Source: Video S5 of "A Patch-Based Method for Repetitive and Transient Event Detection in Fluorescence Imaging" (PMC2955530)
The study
The authors develop software that picks out fluorescent spots that suddenly appear or vanish, as distinct from spots that move sideways. They test it on synthetic sequences and on live cells, untreated or perturbed, filmed by wide-field or TIRF microscopy.

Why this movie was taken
It is the untreated control (labelled "WT") for TIRF. An M10 melanoma cell stably expresses Langerin-YFP, a trans-membrane receptor that is endocytosed and recycled. TIRF shows only a thin slab close to the plasma membrane. The image is grey, with the automatic cell outline in blue; software marks are green for appearing and red for vanishing spots. At right are settings, a frame counter with event readouts, a graph of intensity inside (orange) and outside (grey) the cell, and a histogram of patch distances with its fitted curve. Exposure 100 ms in stream mode, about 10 frames per second, so about 30 s; 358×262 pixels, no scale bar.

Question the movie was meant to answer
How do Langerin-YFP spots behave over time near the plasma membrane of an untreated cell, and which changes does the software mark?

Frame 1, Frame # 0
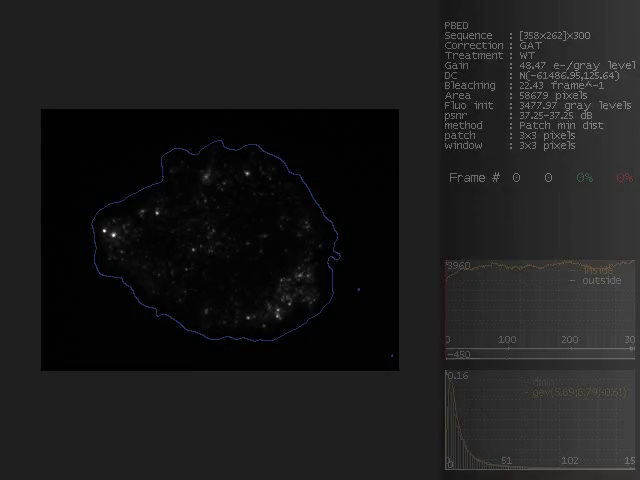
A melanoma cell adheres to the coverslip while cycling Langerin-YFP between its plasma membrane and its endosomes. Langerin is a trans-membrane C-type lectin. In other work on these cells, a myosin Vb/Rab11A/Rab11-FIP2 platform controls the sorting of Langerin vesicles and their docking and fusion at the surface (PMC3618057). TIRF lights only the lowest hundred or so nanometres, so a carrier should appear as it arrives from deeper in the cytoplasm and vanish when it fuses and its receptor spreads through the membrane, or when it withdraws. Fusion can also make a carrier appear: the tag in this cell line is described as lumenal (PMC3618057), and EYFP brightens when an acidic lumen opens to neutral medium (PMC5525284). The experiment asks how often such abrupt changes occur in an untreated cell, as distinct from vesicles gliding along the membrane.

At this moment the cell holds many Langerin carriers close to its adherent surface. They are unevenly distributed: a dense group lies near the margin of the broad end, two very bright spots sit at the opposite, tapered end, and fainter spots are scattered between. The brightest probably carry more receptor or lie closer to the glass, perhaps as larger endosomes or clustered vesicles. The membrane between spots is dim, so little receptor appears spread evenly there. One frame cannot separate docked, moving and internalising carriers, and no events are marked yet.

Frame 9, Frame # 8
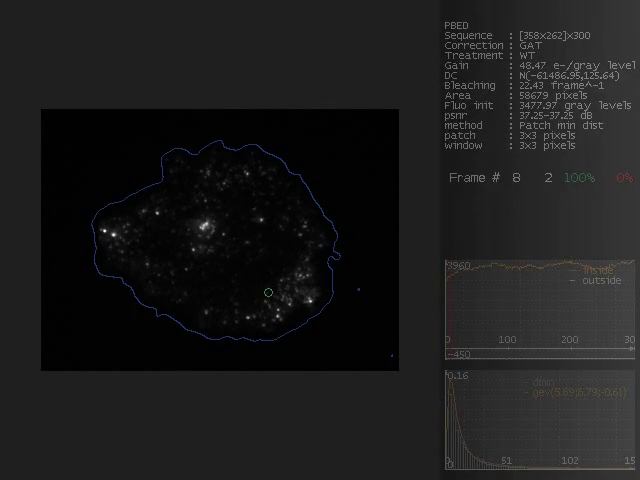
The cell has probably delivered a large load of Langerin to its basal membrane in under a second. At an interior site, away from the dense marginal group, the software marks an arrival at frame 1. By frame 4 the same place holds a compact, bright mass. By frames 7–8 that mass has loosened into a broader, hazy patch with several small bright points inside.

This order suggests that a receptor-rich carrier rose into the TIRF layer and fused, so that Langerin-YFP spread through the surrounding membrane. The remaining points could be receptor held in membrane patches or re-collected for endocytosis. An endosome or cluster of vesicles breaking up just under the membrane could look similar, and only lasting lateral dilution would favour fusion.

At frame 8 a second arrival is marked beside the marginal group, still too faint to interpret. The two brightest carriers at the tapered end persist, and no disappearance has been marked.

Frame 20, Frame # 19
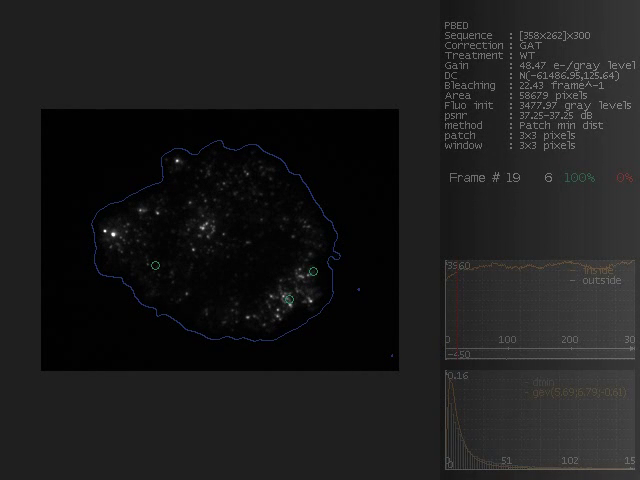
The cell keeps bringing Langerin to its basal surface faster than the software registers losses: marked arrivals rise from two to six in about 1.1 s, with no disappearance. The clearest newcomer is in a lobe near the margin. It is marked at frame 14, faint at 15, and bright with a slight halo by 17–19. A carrier probably moved deeper into the TIRF layer and docked there; fusion is possible, but the signal has not yet spread and dimmed. The arrival marked beside the dense group at frame 8 was briefer: it shone at 9–11 and its site had dimmed by about 14.

The earlier interior patch keeps losing its bright core, leaving a loose group of small points. This fits receptor dispersing after delivery, although the persistent points also allow for an endosome breaking into separate vesicles.

Three arrivals are marked at frame 19, two in or beside the marginal group, suggesting that this region is a busy trafficking site. A single carrier between the patch and the broad-end margin appears by frame 7–8, gains a faint haze and falls to about half by 12, all without a mark. That brief sequence resembles fusion with receptor spreading, and shows that zero marked disappearances does not mean zero loss.

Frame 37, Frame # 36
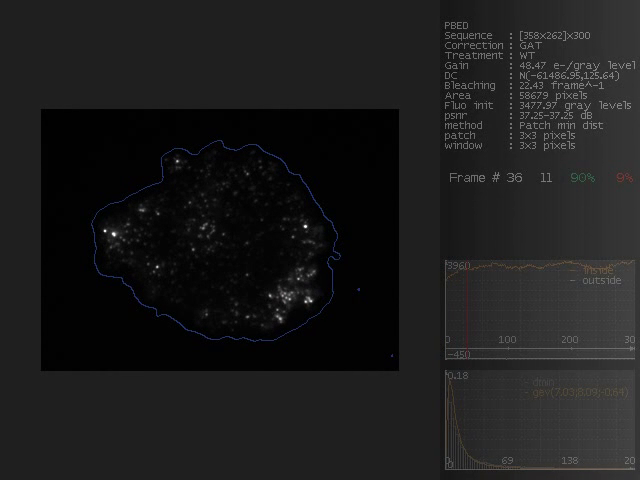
The cell continues to gain Langerin carriers at its basal surface. The running total rises from 6 to 11 in about 1.7 s, and the percentages imply ten arrivals and one disappearance, the first registered. The arrival marked at frame 19 on the side facing the tapered end becomes a compact spot by 21 and persists through 36, favouring a docked carrier over immediate full release.

Near the broad-end margin, another carrier is marked at 21, jumps to full brightness at 23 and then holds its place, again suggesting stable docking. An interior arrival behaves in the opposite way. Near the margin opposite the dense group, a carrier marked at 30 is compact at 32, a faint haze at 33 and almost gone by 35. A spot that spreads and dissolves in about 0.3 s fits near-complete fusion, and its loss is not counted.

In the dense marginal group, a second frame-19 arrival precedes a bright, hazy mass that flares again at 27 and separates into discrete points by 36. The one marked disappearance, at frame 29, falls on this mass. It resembles the earlier interior patch: probably fusion and receptor spread, or an endosome breaking up. The lobe carrier dims somewhat but stays compact, so it shows no clear fusion.

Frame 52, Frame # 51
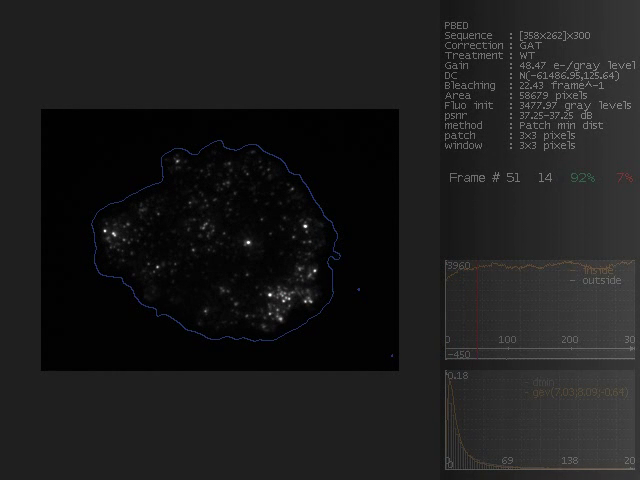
The cell delivers a large Langerin load to a previously sparse part of its basal surface, between the interior patch and the broad-end margin. The software marks this carrier while it is still faint at frame 44. By 46 it is one of the brightest spots in the cell, and by 48 it has a halo. At 51 the core is slightly weaker and the haze around it persists. Rapid ascent and docking would explain the brightening, and the haze suggests that some receptor has begun to enter the membrane. The surviving core argues against complete release so far, and out-of-focus glow from a large endosome could contribute.

At the inner edge of the dense marginal group, another carrier brightens by 41 and remains compact at 51, after a brief haze through the neighbouring group.

The totals imply three more arrivals and no further disappearance. Yet the larger of the two bright tapered-end carriers loses nearly a third of its peak brightness and, from about 39, elongates into two touching cores. An endosome dividing, or a cluster of vesicles coming apart, would explain this better than withdrawal alone.

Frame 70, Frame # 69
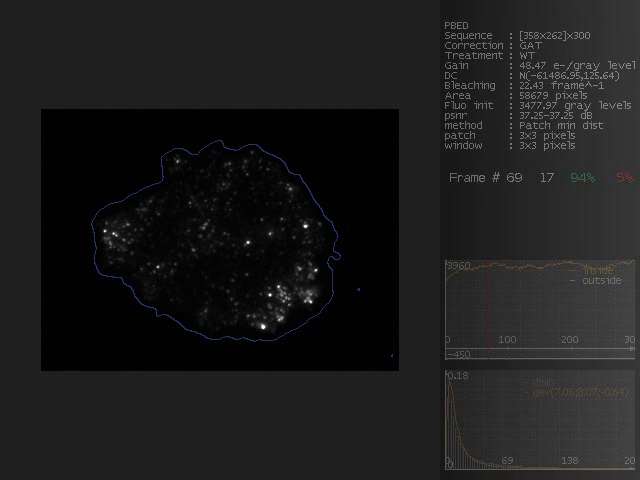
The cell brings another receptor-rich carrier to its basal membrane, at the outer edge of the dense marginal group. Only faint haze lies there at frame 51, yet by 54 this is among the brightest spots in the cell. It keeps a strong core through 69, so it has probably docked, and any receptor release is incomplete.

The carrier that reached the sparse region at frame 44 behaves differently. Its halo shrinks from about 57, leaving a smaller, compact core by 63–69. Receptor released into the membrane and diluted by diffusion would explain this, with some retained at the site. That strengthens the case for partial release, although slight withdrawal from the TIRF layer would also dim both core and halo.

A fainter carrier appears beside it, toward the broad-end margin, by 66 and is still there at 69. The totals imply three more arrivals, 16 against one disappearance, so marked events remain overwhelmingly arrivals. Meanwhile the first interior patch fades gradually without a new loss registered.

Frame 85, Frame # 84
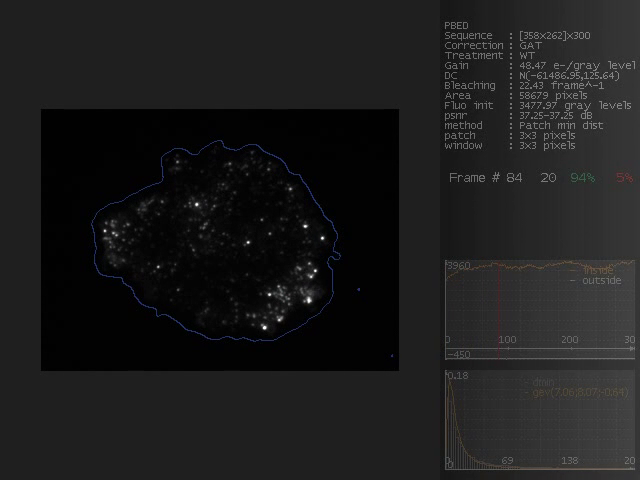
The cell brings two receptor-rich carriers to sparse parts of its basal surface, and they behave differently. Between the tapered end and the first interior patch, a carrier marked at frame 72 is very bright with a halo by 74. By 76 its core has weakened within a loose ring of haze and faint points; by 84 the core is compact and about a third of that haze has gone. This resembles the frame-44 carrier's sequence and fits fusion with partial receptor release, though vesicles scattering from a larger endosome could look similar.

The second, at the broad-end margin, is marked at 74, bright by 76 and still compact at 84 without a clear halo. It has probably docked without detectable release.

A third arrival, marked at the tapered end at 79, flares at 81 and loses about half its signal by 84, leaving a soft patch. So quick a rise and fall fits a carrier that reaches the membrane and releases much of its receptor, though it could also have dipped into the TIRF layer and withdrawn.

The totals imply 19 arrivals and one disappearance. The small carrier beside the frame-44 site dims by about a third but is still there.

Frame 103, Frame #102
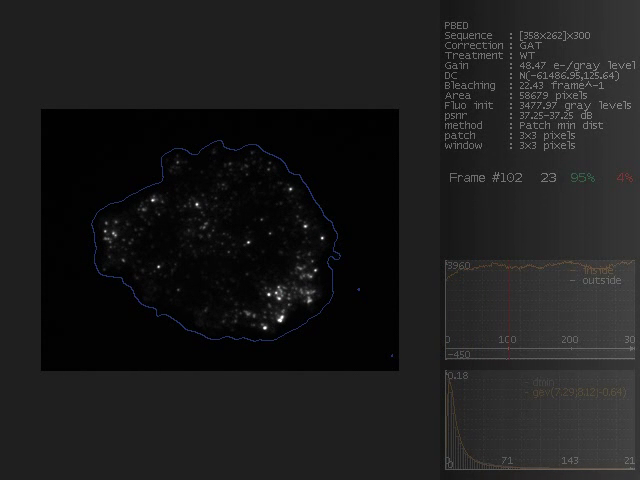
The cell concentrates its delivery in the dense marginal group, where some carriers lose their bright cores as others brighten. Near the margin, one very bright core dims by roughly a third between frames 88 and 100 and breaks into several small points. On the side facing the broad-end margin, a pair of carriers also dims: the inner one elongates and weakens steadily, while its neighbour stays compact through 102. The haze between these two sites was already present before 84 and resolves into points by about 97. Gradual release or an endosome fragmenting would explain the broken core, and slow withdrawal the dimming pair; no sudden burst marks a fusion here.

Meanwhile, a carrier at the group's outer edge brightens by 88, and two cores deeper in the group appear at about 93–94 after a mark at 92. Along the flank near the tapered end, a carrier marked at 95 emerges from a faint group by 97 and is bright and compact by 102, suggesting docking without detectable release.

The totals imply 22 arrivals and still one disappearance, so these gradual losses go uncounted. The compact carrier from frame 44 persists, supporting stable retention after any partial release.

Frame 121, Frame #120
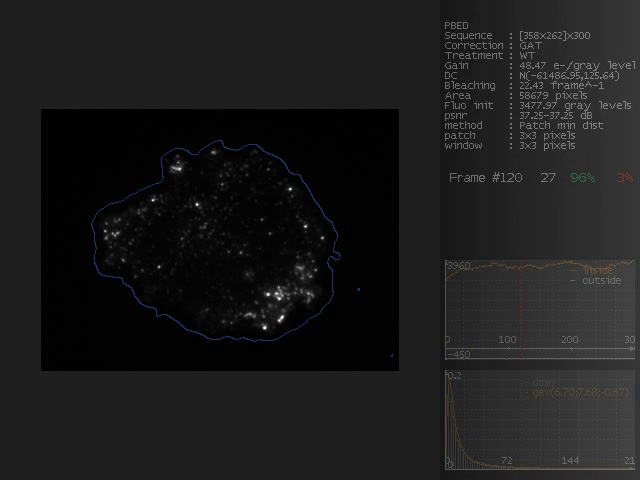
The cell shifts some of its delivery to the margin opposite the dense group. A faint newcomer marked in a small protrusion at frame 111 brightens by 112–115, then weakens slightly. In the neighbouring lobe, a sparse group gains points from about 104–106. After a mark at 117, it becomes a bright, elongated cluster with a halo by 120, probably several carriers docking close together or one large endosome reaching the membrane. Fusion cannot yet be judged.

In the dense marginal group, an arrival marked at 108 shows as a spot at 110 and spreads at once into haze and scattered points at 111–115, which partly fade by 120, repeating the pattern that suggests receptor spreading.

The frame-44 carrier dims from about 110 and is nearly gone by 115, so its retention was temporary. It may have withdrawn, released its remaining receptor or broken up. The totals imply 26 arrivals and still one disappearance, so this loss also goes uncounted.

Inward of the dense group, a small, faint carrier that had sat still gives way at 119 to a diffuse patch that is broader at 120. A steady spot that suddenly spreads fits a docked carrier fusing, though a larger carrier arriving over it could look similar.

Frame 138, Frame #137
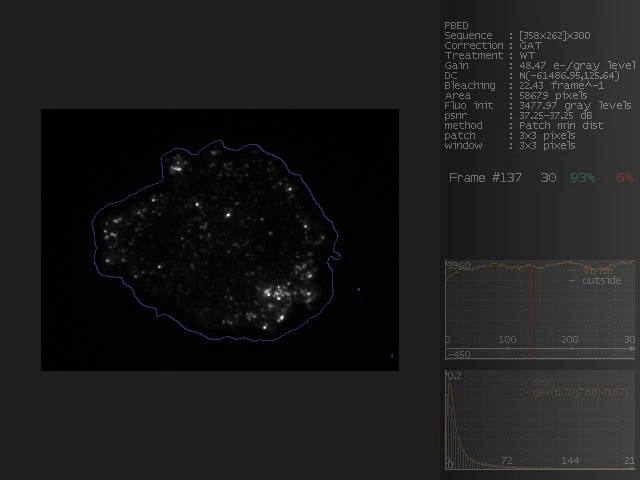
The cell appears to release receptor at the inner edge of the dense marginal group. A compact carrier there at frame 120 swells from about 130 into a bright, broad haze, and the software marks its disappearance, the second of the movie, at 133. The bright mass collapses from 134 and the haze weakens by 137, leaving small points. Fusion with partial spreading of Langerin would explain this, though a breaking-up endosome remains possible. A neighbouring arrival, marked at 126, peaks at 128 and has lost most of that gain by 132, so it too was brief.

In the sparse interior, a carrier marked at 134 is bright and compact by 136–137, suggesting docking. Close by, another spot flares at 131 and is nearly gone by 135, a rise and loss of about 0.4 s that neither count includes. The two lie several spot-widths apart, so they are probably separate carriers. The totals imply 28 arrivals and two disappearances.

The opposite lobe's cluster keeps a bright core within slight haze, favouring docked carriers over full release. The diffuse patch noted at 120 resolves into two or three faint points, as expected if a docked carrier released or broke up there.

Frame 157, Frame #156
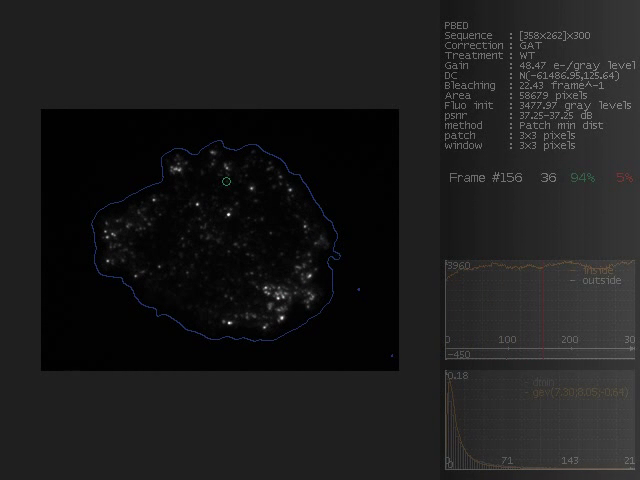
The cell brings more Langerin to the edges of its basal surface. Along the margin beside the dense group, a carrier marked at frame 143 is bright and compact by 145 and stays so through 156, suggesting docking without detectable release. At the broad-end margin, an arrival marked at 146 is a compact spot at 147–148, then loosens at 149–150 into a soft patch that remains at 156. A point that spreads within 0.2–0.3 s fits fusion with receptor dispersing.

On the opposite side, a protrusion carrier marked at 139 brightens by 141, then weakens after about 148. Farther inward, a compact newcomer marked at 154 appears at 156. The arrival marked there at 156 is too faint to classify.

In the dense group, the haze seen at 137 keeps thinning into discrete points, supporting partial spreading or endosome breakup.

The totals imply 34 arrivals and still two disappearances, yet signal inside the cell stays nearly level. Unmarked, gradual losses, with some bleaching, probably offset delivery: the carrier that arrived on the flank near the tapered end at frame 21 has held its place for over 13 s, but dims by about a third between 140 and 156 without a loss being counted.

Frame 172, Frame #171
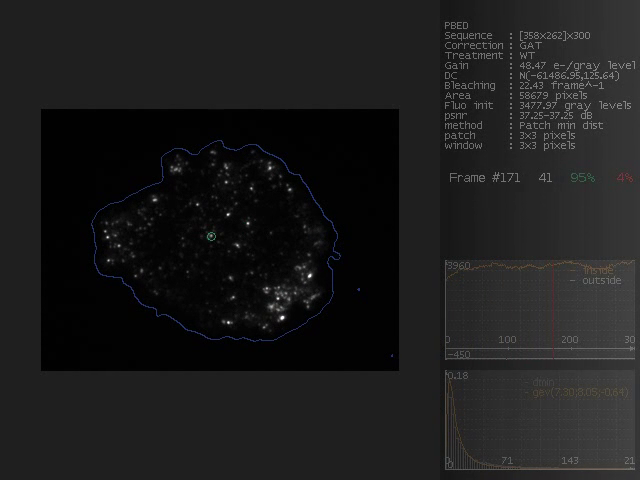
The cell appears to release Langerin at two sites near the margin opposite the dense group. The carrier marked at frame 156 is bright and compact by 158, gains a halo at 161, and has its widest haze at about 162–164 as core brightness falls. By 171 much of the haze has faded and a small core remains. This fits fusion with partial release and diffusion of receptor through the membrane, although a breaking-up endosome remains possible. The larger delivery lies closer to the edge and toward the broad end: marked at 160, it is among the brightest spots at 162, then weakens by about a quarter within 0.2 s as small points appear around a surviving core.

A newcomer near the frame-134 carrier behaves differently. Marked at 164, it is compact by 165–166 and unchanged at 171, suggesting docking without detectable release.

In the dense group, two outer carriers brighten and keep strong cores, one by about 158 and the other by 165. The frame-168 arrival there flashes at 170. A carrier marked in the sparse region beside the group at 169 is just appearing. The frame-171 mark falls where a fainter spot was already visible, so it may be a second arrival or the same carrier moving closer to the membrane.

The totals imply 39 arrivals and still two disappearances.

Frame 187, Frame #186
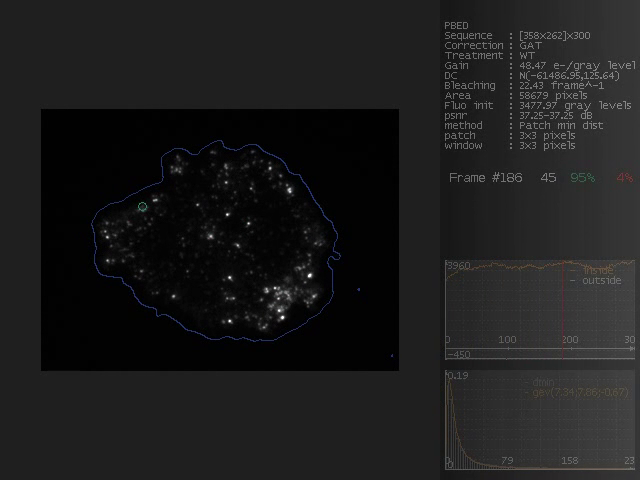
The cell delivers a receptor-rich carrier to its interior membrane, at the site marked at frame 171. The carrier brightens greatly by 172–173 and has a halo by 174, then loses core intensity from 176–178. By 186 only a modest core remains among faint points and thinning haze. Fusion with partial release and receptor diffusion fits this well, although breakup of an endosome is not excluded. The rapid brightening settles the earlier doubt: the frame-171 mark caught a real surge of receptor at the membrane, whether from a new carrier or a faint one rising.

Other arrivals stay compact. In the sparse region beside the dense group, the carrier marked at 169 is bright by 172 and unchanged at 186. One at the margin opposite the dense group, toward the broad end, is marked at 176 and bright by 178. Another, inside the dense group, is marked at 178 and keeps a strong core from 180. All have probably docked without detectable release. In the outpost of the dense group toward the broad end, a carrier marked at 183 appears at 184–185. On the flank between the dense group and the tapered end, a compact spot bursts in at 186 without a mark. The frame-186 mark, near the opposite flank, is too faint to classify.

The totals imply 43 arrivals and still two disappearances.

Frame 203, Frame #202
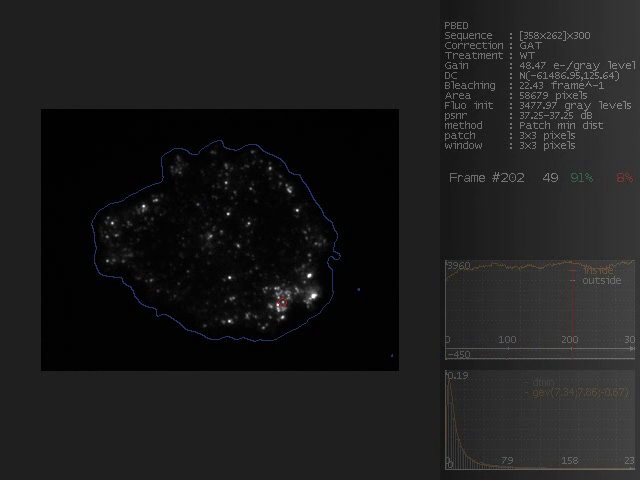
The cell's marked losses catch up briefly: the totals imply 45 arrivals and four disappearances, two of each since frame 186. Both losses are marked at nearly the same place inside the dense group, but neither shows a carrier leaving in this interval. At 188–190 a small carrier appears there and shifts sideways, then settles as a compact spot, so the frame-189 mark probably caught its step along the membrane. That carrier is still compact when the second loss is marked at 202.

The largest delivery goes unmarked. In the small outpost toward the broad end, where the carrier marked at 183 had settled, signal more than doubles between 193 and 195, carries a wide haze by 198 and still has a strong core at 202. A large endosome or several carriers probably reached the membrane, perhaps with partial release.

The carrier marked at 186 is bright by 188 and persists to 202, favouring docking. Another, near the broad-end margin, is marked at 188, visible by 189–190 and still compact at 202; one at the tapered end, marked at 201, is bright by 202. The flank carrier of 186 lasts one frame as a point, becomes a soft blur at 187–189 and is nearly gone by 192, suggesting quick fusion. The frame-171 site keeps fading into faint points, supporting dispersal there.

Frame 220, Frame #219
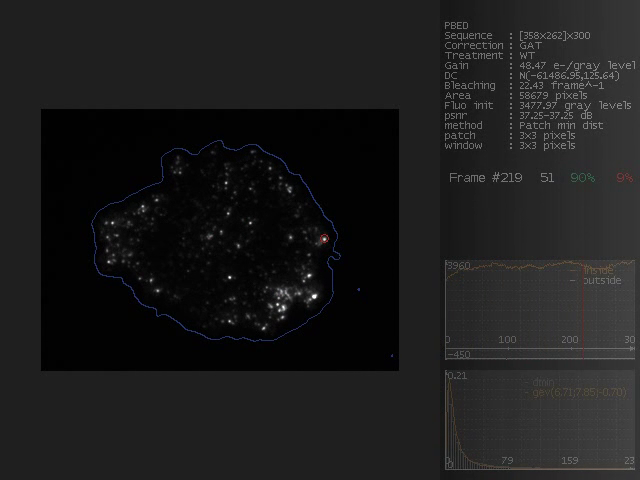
The cell appears to release Langerin at the edge of its tapered end. An arrival marked there at frame 205 becomes a bright, blurred patch by 207–208; the haze then thins, leaving small, discrete points by 219. Fusion with receptor spreading through the membrane fits this sequence, although a breaking-up endosome could also leave scattered points. In the dense group, the carrier marked as a loss at 202 is gone as a compact point at 204, with a blurred patch just beside it, so it probably fused or shifted sideways and dispersed.

At the broad-end margin, a carrier appears abruptly at 208, stays compact and flares further as it is marked as a loss at 219. Its disappearance is not yet visible, so it may be about to fuse or withdraw. Nearby, the carrier that had been bright at 202 fades between about 208 and 212 without a mark, so its stay was limited to about 2 s.

On the flank between the tapered end and dense group, one carrier brightens gradually, probably rising or sliding in too slowly to count, while another beside it jumps into view at 219, also unmarked. The outpost cluster loses much of its haze but keeps a strong core, supporting partial release or dispersal.

The totals imply 46 arrivals and five disappearances.

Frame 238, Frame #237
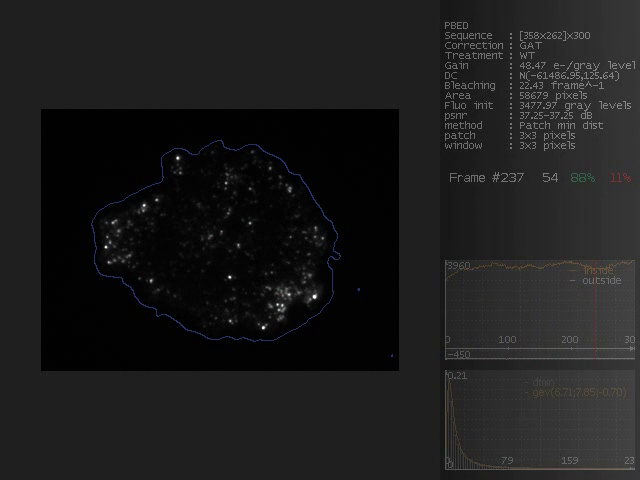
The cell appears to release Langerin from the broad-end carrier marked as a loss at frame 219. Its flare gives way at 220 to a blurred core, which has collapsed by 221–222 into a soft haze that thins over the next half second into faint, separate points. A rapid core collapse followed by spreading fits fusion and receptor diffusion better than simple withdrawal, though an endosome breaking up is still possible. The sixth loss, marked at 220 at the dense group's margin, is different: a second spot flashes for one frame beside a bright carrier that itself persists.

Delivery continues elsewhere. In the lobe opposite the dense group, toward the tapered end, a carrier marked at 227 is very bright by 228 and stays compact through 237, suggesting docking without detectable release. Another, marked at the tapered end at 224, is bright by 225 and also holds its core.

The flank carrier that appeared abruptly at 219 fades between 222 and 228, while its slowly brightening neighbour holds. At the dense group's edge, one weakens into scattered points. The outpost keeps its core. The totals imply 48 arrivals and six disappearances, with none added after 228.

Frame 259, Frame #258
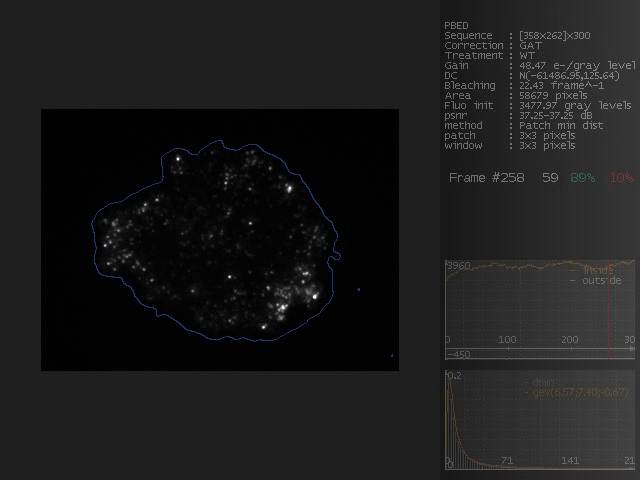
The cell keeps bringing Langerin to its basal surface, with its largest delivery at the margin opposite the dense group, toward the broad end. A faint spot there at frame 245 is one of the cell's brightest by 247–248, and by 258 it still has a strong core within a slight haze. Such a fast rise suggests a carrier ascending and docking, or a receptor-rich endosome joining one already there. The surviving core argues against full release.

Between the outpost and the broad-end margin, a carrier marked at 242 brightens sharply by 244 and stays compact, dimming by only about a fifth by 254. A second spot, marked at 252, flickers beside it at 253–254 and is firmly there at 258, so two carriers probably sit side by side. In the dense group, a core marked at 257 brightens late, and haze spreads beside the outpost at 258, both too recent to judge. On the flank between the tapered end and the dense group, a spot appears without a mark at 256 and gains a little haze.

The tapered-end carrier that held its core at 237 is still compact at 258, only slightly dimmer. The totals imply five more arrivals and still six disappearances. The lobe carrier from 228 stays compact, strengthening the case for docking.

